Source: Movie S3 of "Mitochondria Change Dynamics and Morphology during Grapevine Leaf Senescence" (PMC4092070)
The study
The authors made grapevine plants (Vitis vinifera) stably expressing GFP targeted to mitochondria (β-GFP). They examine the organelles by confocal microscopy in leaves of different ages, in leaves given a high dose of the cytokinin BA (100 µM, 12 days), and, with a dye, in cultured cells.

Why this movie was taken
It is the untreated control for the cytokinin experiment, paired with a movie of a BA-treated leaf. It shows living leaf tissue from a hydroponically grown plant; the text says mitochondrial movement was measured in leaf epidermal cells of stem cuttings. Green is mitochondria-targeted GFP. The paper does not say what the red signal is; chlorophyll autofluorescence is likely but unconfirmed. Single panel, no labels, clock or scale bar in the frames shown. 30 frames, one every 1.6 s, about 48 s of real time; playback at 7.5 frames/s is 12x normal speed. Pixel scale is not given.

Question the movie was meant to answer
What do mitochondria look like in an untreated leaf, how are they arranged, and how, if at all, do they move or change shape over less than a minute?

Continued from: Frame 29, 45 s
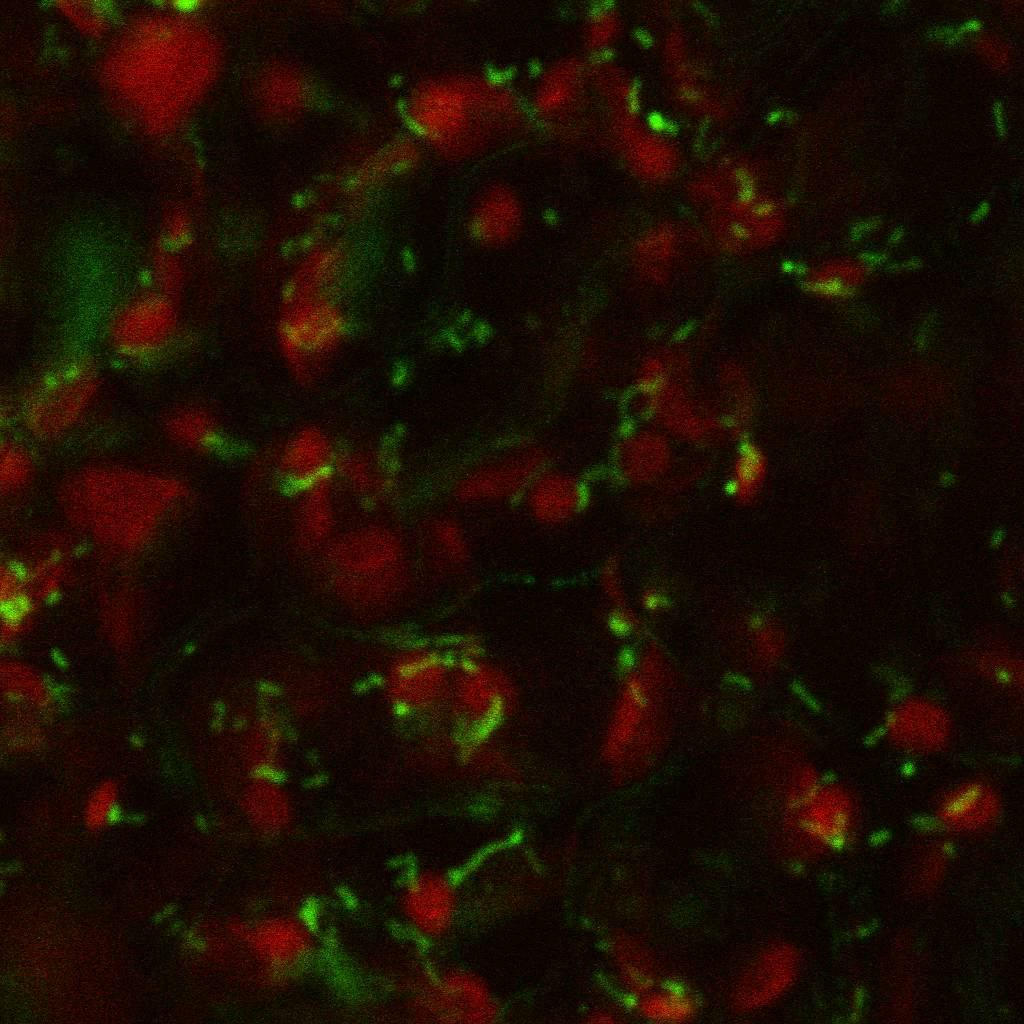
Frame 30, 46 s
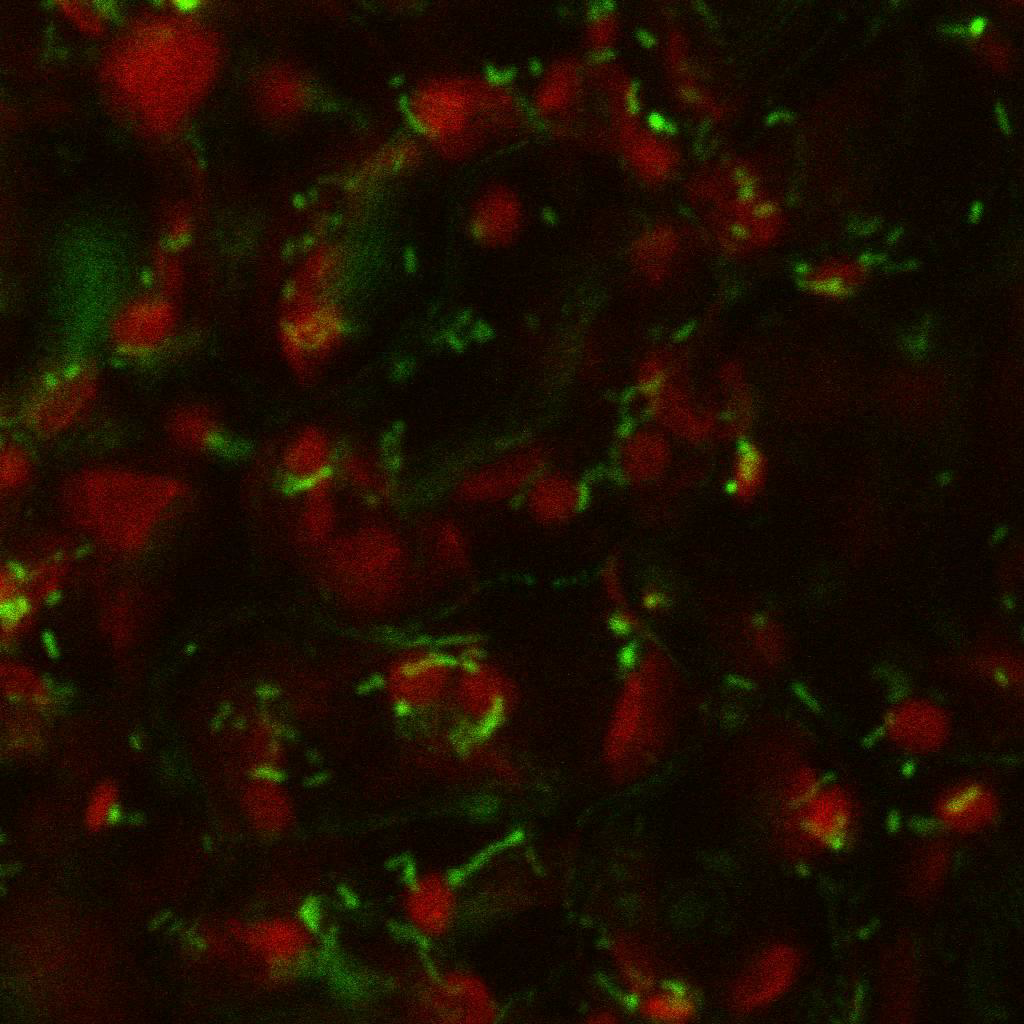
Most mitochondria hold position in these last 1.6 s, about nine in ten still overlapping where they just were, while a few move independently, so transport remains selective to the end. Beside one chloroplast-like body, a small mitochondrion shifts about its own length and turns upright next to a stationary rod, close enough to touch but not shown to fuse. At the far edge of the tissue, an elongated mitochondrion becomes a bright compact body with a thin tail, probably by contracting or tilting. The rod over the tapered body is gone just as the mitochondrion at the body's end becomes brighter and larger, so it probably ran there and now overlaps it. The mitochondrion freed earlier at the edge of the large cell blurs in place as it leaves focus, so disappearance alone is not evidence of fission or long-distance travel.

On the paired chloroplast-like bodies, the row I called short pieces again looks like a nearly continuous thread, which weakens any reading of fragmentation there. The branched group, though gapped, keeps its place.

The untreated baseline is thus mainly dots and short rods that linger at one site for seconds, with brief, probably actin–myosin-driven runs and frequent changes of contact and shape. These add up: by 46 s only about four in ten still overlap their starting positions.

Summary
Cells in this leaf keep their mitochondria in thin cytoplasm around probable chloroplasts and large vacuoles. From 0 s the population is mainly separate dots and short rods with a few threads, and that mix persists to 46 s. In any 1.6 s about nine in ten stay in place while a few travel in bursts (from 2 s; again at 32–35 s), but the moves accumulate: after 46 s only about four in ten still overlap their starting positions. A rod runs one way along a curved stretch at 16–18 s, and several pieces run back along it at 22–26 s and then stall. Another mitochondrion is drawn off a chloroplast-like body from 14 s, gathers into a looped mass, and extends an arm that breaks free at 34 s, all in one direction. In Arabidopsis mesophyll, directional runs depend on actin whereas the wiggling of chloroplast-associated mitochondria largely does not (PMC7935954); neither actin nor myosin is labelled here.

Contacts change within seconds. A compact end piece leaves a bright mitochondrion and stays with thin threads by 8 s; a thread and a small mitochondrion look continuous from 11 s, but the small one stays brighter and is alone again at 19 s; a piece swings out of a beaded row by 26 s; and a thread over a chloroplast-like body parts at 43 s. Most of these fit touching and parting as well as fusion and fission. The branched group holds its place and develops gaps late, which favours a cluster, although it also dims.

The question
The movie answers this partly. It clearly shows that untreated mitochondria are mostly discrete dots and short rods, with some threads. About 40–45% touch chloroplast-like bodies, roughly twice the chance level, and others lie apart. It also clearly shows uneven motion: most linger while some travel, pivot or bend (2–6, 14–19, 22–35 s).

True fusion and fission are not settled. In tobacco-relative leaf epidermis, fusion occurs at about 0.014 events per mitochondrion per minute (PMC13123921); at that rate only one or two would be expected in this field. One optical plane and 1.6 s sampling lose fast organelles, and without a scale there are no absolute speeds. Cell type is uncertain. In the paired cytokinin movie, once tissue drift is removed, nearly nine in ten mitochondria still overlap their starting positions at 46 s and most are rounder, so the untreated organelles are more mobile and more elongated; this is one field of each.

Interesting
1. A rod across one chloroplast-like body keeps its place and its angle to within about 10° for the whole movie. A rod standing out from another turns by about 25° and looks a fifth shorter by 26 s, while that body itself narrows, yet the two stay together. Tethering could stabilise metabolite exchange. I am confident of the persistence but not of physical contact. Three-dimensional imaging with a chloroplast-envelope marker, followed by actin disruption, would distinguish tethering from crowding.

2. One curved stretch carries mitochondria both ways within about 10 s (16–18 s, then 22–26 s). A bundle of mixed polarity or two neighbouring tracks could allow this, and it may even be the same organelle turning back. Confidence is good for the two directions and low for the organelle's identity. Faster imaging with labelled actin, plus photoconversion of single mitochondria, would test it.

3. The presumed chlorophyll signal also fills large angular bodies and a tapered body with a thin tail, unlike typical round chloroplasts. These could be deformed or out-of-focus plastids, or another autofluorescent material such as phenolics. The shapes are clear but their identity is not. Emission spectra and a plastid-envelope or stroma marker would resolve it.

